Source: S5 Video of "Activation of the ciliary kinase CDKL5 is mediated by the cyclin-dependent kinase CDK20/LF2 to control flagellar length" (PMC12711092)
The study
The authors use the two-flagellated green alga Chlamydomonas reinhardtii and mouse cells to ask how CDKL5 is regulated and what it does in cilia and flagella, using live imaging, immunofluorescence and mass spectrometry.

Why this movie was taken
It belongs to a set of high-speed clips of single swimming cells (wild-type, lf5, and lf5 rescued with CDKL5-GFP) recorded to illustrate flagellar waveforms. This clip shows an lf5 mutant cell. The lf5-2 allele lacks the part of the CDKL5 gene encoding the kinase domain and is probably null; two uncharacterised neighbouring genes are also deleted. There is a single greyscale panel and no fluorescent marker. According to the methods, waveform recordings used DIC microscopy at 1,000 frames per second; the playback rate of this file is not stated. It has 110 frames, with no printed clock or scale bar in the frames supplied, and no pixel size is given for this clip.

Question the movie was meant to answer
What shapes do the flagella of a swimming lf5 cell take during the beat, and how do the two flagella move relative to each other?

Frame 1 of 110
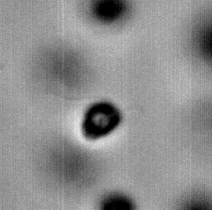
This Chlamydomonas cell is an lf5 mutant, and its two flagella are probably out of step already. The organelles are rooted at basal bodies in the anterior pole and normally beat a breaststroke: they sweep backward nearly straight in the power stroke, then return as a bend travels from base to tip. Axonemal dyneins slide the doublet microtubules of the 9+2 axoneme to make these bends. In wild-type cells the pair usually beats in near synchrony at about 50–60 Hz, so at 1,000 frames per second one beat would span roughly 16–20 recorded frames.

CDKL5 is a kinase that helps restrain flagellar length, and cells lacking it grow abnormally long flagella (PMC9733891). The clip asks how flagella lacking it bend and whether the two stay coordinated, though two neighbouring genes are also missing.

At this instant the cell has a compact, slightly tapered ovoid body, dense as expected of a cell packed with chloroplast. Both flagella are very faint. The outer part of one trails away from one flank, as at the end of a power stroke, while the other makes a short hook on the opposite side of the broader end, as in recovery. The anterior pole is therefore probably at that broad end. The blurred neighbours are probably cells at other depths.

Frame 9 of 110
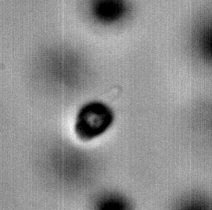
The two flagella are in different phases of the beat: one has just begun recovery while the other is finishing it. The first, swept back at the start, hooks at its root by about frame 5 and by frame 9 has opened into a hairpin, two faint limbs joined by a tight curve beside the broad end. A recovery bend gives this shape when dynein-driven sliding is switched across the axoneme and the bend travels tipward, keeping the flagellum folded to reduce drag.

The second flagellum is fainter, probably because it lies partly out of focus. Its hook moves outward on the other side of the cell and opens, leaving a nearly straight shaft by about frames 8–9, so it is well ahead of its partner. Two flagella arising beside the broad end make that end the likely anterior pole.

The body shifts by about a sixth of its length, mostly away from the first loop, moving faster once that loop appears. At this scale viscosity dominates and coasting is negligible, so this fits the backward slip expected while both flagella recover. One mismatch cannot yet be tied to CDKL5 loss.

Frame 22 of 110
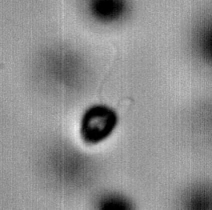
The two flagella now beat nearly in opposition: the second has made a power stroke alone and is starting another recovery, while the first is only now finishing its own. The first flagellum's loop widens by frame 15 and its bend then runs outward. By frame 22 a long shaft reaches about one and a half body lengths from the broad end, curved only near its tip, as expected when dynein-driven sliding carries a recovery bend from base to tip. Its length fits the known lf5 phenotype, though there is no scale.

The second flagellum is extended to the side at frames 10–12, then sweeps back toward the body flank. A new hook appears at its base by frames 17–18 and opens into a loop by frame 22.

The body turns roughly 25° opposite to that one-sided sweep by frame 17, then turns back as the first flagellum unfolds, with little net travel, as unbalanced torques predict.

The second flagellum's postures return after about 21 frames, or about 48 Hz if no frames were dropped. The first has spent about 17 frames in recovery alone, so its beat is probably slower. A transient slip is possible, which wild-type cells also show (PMC3973360).

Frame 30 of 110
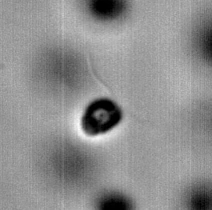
The first flagellum has finished recovery and is now in its power stroke, swinging sideways and back while staying extended. Its tip curve straightens out by about frame 25, and by frame 30 the shaft has turned through roughly 50°. The outer part lags behind the base in a shallow curve, as expected if dynein-driven sliding bends the proximal axoneme first, with viscous drag or continued active bending shaping the distal part.

The second flagellum is catching up. Its loop moves outward from the opposite side of the anterior pole through frames 23–29 and unfolds, and by frame 30 a faint extended shaft is starting its own power stroke. The two strokes therefore begin to overlap.

The body moves about a fifth of its length toward the broad end and turns roughly 20° opposite to the first flagellum's sweep, as force and torque balance predict while only that flagellum is pushing. This forward step strengthens the case that the broad end is anterior.

The first flagellum is still mid-beat about 25 frames after its loop appeared, further supporting a slow beat if no frames were dropped.

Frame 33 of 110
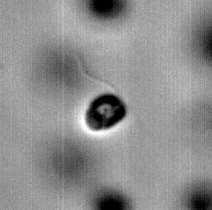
Both flagella are now in the power stroke and push the cell forward together. In the first, the base sweeps backward faster than the outer part: the proximal shaft turns through roughly another 20° and arches over the broad end, while the outer half turns less, so the bend between them sharpens into a shallow S. This fits dynein-driven sliding bending the axoneme near its base while drag holds back the distal part. A long lf5 flagellum could lag more because drag grows with length, but an active distal bend could look the same, and one clip cannot separate them.

The second flagellum, much fainter, remains extended on the opposite side and swings back toward its own flank.

The body advances about 15% of its length toward the broad end, roughly twice as fast per frame as over the previous interval, while turning only a few degrees. That fits peak thrust from two strokes whose torques largely cancel.

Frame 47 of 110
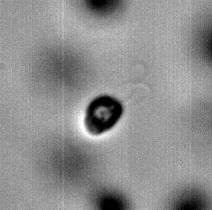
Both flagella are now in recovery nearly together, so this lf5 cell can coordinate a breaststroke. The first flagellum ends its power stroke with a sharp bend near its base at about frames 36–37, its outer part still trailing beside the body, and the second hooks on the opposite flank at about frame 37. Dynein-driven sliding then probably carries both bends tipward. By frame 47 they lie roughly 0.8–0.9 body length beyond the anterior pole, the second slightly behind.

The body moves forward about 12% of its length until about frame 37, then slips back about 20%, as expected when both flagella recover.

The first flagellum's hooks at about frames 5 and 36–37 imply a roughly 32-frame beat, or about 31 Hz if no frames were dropped, slower than typical wild type. The second's hooks at about frames 18 and 37 imply only about 20 frames. The pair has therefore come into step not by sharing a rhythm but because the faster flagellum gained a beat on the slower one.

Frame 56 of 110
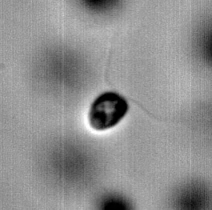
The two flagella have finished recovery and entered the power stroke together, the clearest breaststroke so far. Their bends reach the tips by about frames 51–54, then the shafts swing apart, the second turning through about 65–70° from frame 49 to 56. By frame 56 they are near mirror images: each base has swept roughly perpendicular to the cell axis while the outer part trails forward by some 45°. The same lag on both sides suggests that it belongs to this beat, whether drag or active bending causes it.

The body slips back slightly until about frame 50, then moves forward about 20% of its length with little turning, as expected when paired forces cancel sideways. Both flagella rise from the broad end, confirming it as anterior, and each spans at least about 1.5 body lengths, so the second is not markedly shorter.

The second flagellum reaches this stroke posture about 23–24 frames after its previous one, at frames 31–33. The first, by contrast, was further through its power stroke at frame 30 than it is now, 26 frames later, so it still takes longer per beat. The pair is sharing this stroke despite unequal rates.

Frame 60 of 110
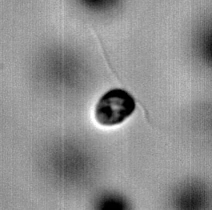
The cell is still in a joint power stroke, but its two flagella no longer match in shape. In one, the outer shaft catches up with the base, swinging back through roughly 35° from frame 56 to 60 and straightening as the bend near its root disappears at the body edge. In the other, the proximal part turns back by about 25° while the outer part follows less, so the bend between them sharpens close to the body, much as at frame 33. Dynein-driven sliding near the base with drag on the distal part would still explain this; the difference may reflect a small phase lead, unequal bending, or tilt of one beat plane, since its outer part fades.

The body advances about 15–20% of its length in four frames, faster than before, as expected near peak thrust. It may also turn a few degrees opposite to the straighter flagellum's sweep, consistent with that longer, extended shaft exerting more torque.

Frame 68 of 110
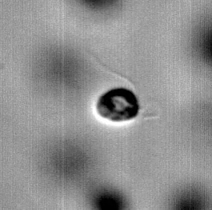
The two flagella have slipped out of step: one is already in recovery while the other is still ending its power stroke. The flagellum that was more bent at frame 60 hooks at its base by frames 62–63 and opens into a hairpin, whose free limb points forward by frame 68 as the bend probably travels tipward. The bend read as drag lag at frame 60 is therefore better explained as this flagellum nearing recovery, leading its partner.

The other flagellum stays extended and swings back another 35° or so in space, about twice that relative to the turning body. Only from about frame 66 does a bend build at its root, and no loop has opened by frame 68, so it is already at least six frames behind.

The body turns roughly 35–40° opposite to this late sweep, evenly from frame 60 to 68, and creeps forward only until about frame 64, as expected from increasingly one-sided thrust. The leader's hooks near frames 37 and 62–63 give about 40 Hz if no frames were dropped, slower than its previous beat, perhaps because it was coupled to its slower partner. Wild-type cells also slip (PMC3973360), so this cannot be pinned on CDKL5 loss.

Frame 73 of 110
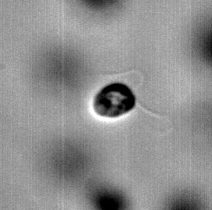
The trailing flagellum has now switched to recovery while its partner, well ahead, is finishing recovery and probably starting the next power stroke. In the trailing flagellum, the root bend opens into a clear loop by about frame 70 and reaches about a third of a body length from its root by frame 73. Its outer shaft still lies back along the body flank, as expected if a dynein-driven bend starts proximally and travels tipward.

In the leader, the bend moves from about half to nearly one body length out, leaving an extended proximal shaft that turns 25–30° sideways and back, although the distal end is still folded. One long axoneme can thus overlap the end of one stroke with the start of the next.

The body slips about 15% of its length backward and sideways, then reverses its earlier turn, opposite the leader's basal sweep. The leader's hook at frames 62–63 and the trailing flagellum's near 69–70 put the lag at about 7 frames, roughly a third of the leader's beat.

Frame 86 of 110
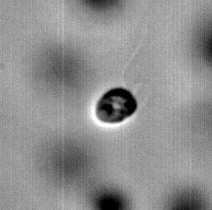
The two flagella are drifting further out of step, so that one drives the cell while the other recovers. The leader completes a power stroke by about frame 82, its bend having reached the tip as the shaft sweeps back; by frames 83–84 its base hooks and a loop opens beside the anterior pole. The trailing flagellum meanwhile carries its recovery bend outward, and by frame 86 its shaft is extended and beginning to sweep back, outer part lagging.

The cell rocks as alternating torques predict: it turns roughly 40° opposite to the leader's sweep by about frame 80, then turns back about 30° as its partner pushes, shifting about 15% of its length sideways and back rather than forward.

Matching postures put the lag near 9–10 frames, close to half of the leader's beat. The leader's hooks at frames 62–63 and 83 imply roughly 48 Hz if no frames were dropped, back to its rate before the joint stroke and probably why it is pulling ahead of its slower partner.

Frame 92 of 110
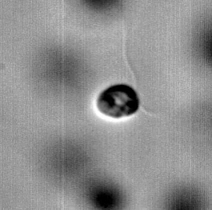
The trailing flagellum is still in its power stroke, while the leader is well through recovery, so they remain near half a beat apart. In the trailing flagellum, the outer shaft swings back through about 30° but stays angled forward of the base, leaving a shallow S; dynein-driven basal bending, with drag or active bending farther out, still explains this.

The leader's loop fades around frame 88, and at frames 89–90 two short limbs project from the other side of the anterior pole. One then lengthens to about 0.4 body length by frame 92, probably the proximal part straightening as the recovery bend moves tipward, although the distal part is unseen.

The body turns roughly 25° opposite to the trailing flagellum's sweep, as one-sided torque predicts, and after about frame 89 shifts about 10% of its length, mostly sideways. Some of the leader's apparent swing therefore comes from its base being carried round. The trailing flagellum has not hooked again 22 frames after frame 70, although the leader took about 21 for a whole beat. That fits the 31–34 frames of the trailing flagellum's two earlier beats, so the leader should keep gaining.

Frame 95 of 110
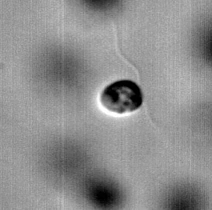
The two strokes now overlap: the leader has begun its next power stroke while the trailing flagellum nears the end of its own. In the leader, the visible shaft lengthens to about 0.8 body length and its proximal part turns back by roughly 35°, with the outer part angled more forward. This confirms that the short shaft at frame 92 was finishing recovery.

In the trailing flagellum, the shallow S sharpens: the middle turns back another 20° or so while the tip follows less, and the bend moves clear of the body edge. Basal bending with distal drag may explain the outer curve, but the sharpening near the root is probably the first sign of its recovery bend, as at frame 60.

The body shifts about 15% of its length forward and toward the trailing flagellum with little turning, as expected when both sweeps push while their torques partly cancel.

The trailing flagellum still has no loop 25 frames after frame 70, in keeping with its earlier slow beats. The leader hooked at frame 83, so it is now at least 12 frames ahead in a cycle that takes it about 21.

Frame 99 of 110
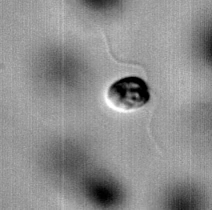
The two flagella are probably coming back toward step, because both are now in the power stroke with similar S shapes. In the leader, the visible shaft lengthens to about 1.3 body lengths and its proximal part swings past perpendicular to the cell axis, while its outer part still angles forward.

The trailing flagellum is a few frames further on. Its middle turns back another 35° or so to lie nearly parallel to the body, its outer part turns much less, and the bend near its root sharpens and moves outward. This fits dynein-driven sliding starting a recovery bend, though no loop has opened.

The body advances about 20% of its length with little turning, as quickly as in the synchronous stroke at frames 56–60, so overlapping strokes restore balanced thrust.

The trailing beat has lasted at least 29 frames since frame 70, against 21 for the leader. The leader has therefore gained almost a full extra beat, as it did over its partner's slow beat between frames 5 and 37. Wild-type cells also resynchronise after slips (PMC3973360), but here the gain has come twice in about 100 frames.

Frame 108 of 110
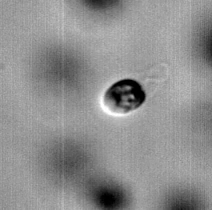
The cell is back in near synchrony: both flagella have entered recovery within a few frames of each other. In the trailing flagellum, the root bend tightens into a hook by about frames 101–102 while its outer shaft sinks back along the body. Dynein-driven sliding then probably carries the bend tipward, opening a hairpin about two-thirds of a body length beyond the anterior pole by frame 108.

The leader's shaft sweeps back until about frame 103, when a small hook stands out at its root beside the anterior pole. Its outer part then sinks along the opposite flank, and by frames 106–108 a limb leads forward from that side and crosses the first hairpin.

The body stalls until about frame 103, then slips back about 13% of its length, as expected for joint recovery.

If no frames were dropped, the trailing beat lasted about 32 frames (31 Hz), while the leader's hooks at about 62, 83 and 103 mark two beats of 20–21. In wild-type slips, one flagellum also gains extra, faster beats (PMC3973360), so this need not reflect CDKL5 loss.

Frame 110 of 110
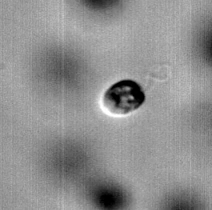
Both flagella are in recovery and are drawing their distal parts forward past the anterior pole. Over these two frames the limb that still ran back toward the body flank at frame 108 pulls away from it. The folded flagella become more compact and end as a heart-shaped, crossed outline, while its far edge barely advances. Dynein-driven bends moving tipward would shorten the remaining free limbs in this way. The body slips back only another 3% or so of its length, as expected for the weak drag of folded flagella.

The crossed outline is most likely the two flagella overlapping, because each hooked separately within a few frames of frame 102. One flagellum bent twice would look similar, so which limb belongs to which is less certain.

Over the whole clip, this lf5 cell makes recognisable breaststrokes with long flagella, one beating every 31–34 frames and the other about every 20–25. They come into step near frames 37–60 and again after about 101, and drift apart between. This single cell cannot assign the unequal rates to CDKL5 loss.

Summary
This lf5 cell swims by a breaststroke with two flagella that beat at different rates. Axonemal dyneins, by known mechanism, slide doublets to sweep each flagellum back, then send a recovery bend tipward. Frames correspond to milliseconds only if none were dropped; the paper's wild-type clip gives a plausible 21-frame beat (about 48 Hz).

One flagellum hooks into recovery near frames 5, 36–37, 70 and 101–102, every 31–34 frames. The other hooks near 18, 37, 62–63, 83 and 103, every 19–25 frames. They begin out of step, the faster one making a power stroke alone around frames 10–17. They recover together from 37 and share a power stroke at 53–60. The faster then pulls ahead, near-opposite phases rock the body around frames 80–92, power strokes overlap again by 95–99, and both recover from about 102.

Viscosity makes the body follow these forces almost instantly: it advances in joint power strokes, slips back in joint recovery and turns by about 25–40° in one-sided strokes. Net travel is about 0.85 body length, mostly toward the anterior pole.

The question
The movie answers this for one cell. Each flagellum shows recognisable power and recovery shapes: a long shaft sweeping back with its outer part lagging (frames 30–33, 56, 92), and a hairpin or loop moving outward (9–22, 47, 68–73, 106–110). Their relative movement varies: out of phase at 1–25, near-mirror breaststroke at 37–60, a growing lag from about 61, nearly opposite phases at 80–92, and near synchrony again from about 101. The second flagellum is faint before frame 37, and the two cross after 106, so details there are less certain. In the wild-type clip both flagella stay in step at about 21 frames per beat. The other three lf5 clips range from near synchrony to a similar mismatch (about 35 against 19 frames in one). That hints at weaker coordination without CDKL5, but a few cells cannot establish it, and two other genes are missing.

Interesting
1. The faster flagellum beats at about the rate of the wild-type clip, so the slower one is the unusual partner, although the two look similar in length. In wild-type slips it is the trans flagellum (farther from the eyespot) that speeds up, by about 30% (PMC3973360); here the ratio is about 1.5. Coupling between unequal oscillators may be too weak to hold them together. Confidence is high for the unequal rates, low for identity and cause. Test: mark the eyespot and track many beats in all three strains.

2. Both flagella lag distally in an S shape during power strokes. Drag on extra length may contribute, but isolated Chlamydomonas axonemes, including long lf4 ones, showed no dependence of beat frequency on length, and drag was estimated to be small against bending forces at 15 µm (PMC12709253). Active bending or early recovery is therefore a strong alternative. Confidence is high for the shape, low for the cause. Test: compare curvature in other long-flagella mutants and in lf5 flagella regrown to wild-type length, and vary viscosity.

3. The body's internal pattern changes as the second flagellum becomes traceable. The cell may be rolling about its long axis: wild-type cells roll at 1–2 Hz (PMC7617974), which would be roughly 40–80° over 110 ms. A focal shift could look the same. Confidence is low. Test: image in multiple focal planes while tracking the eyespot.

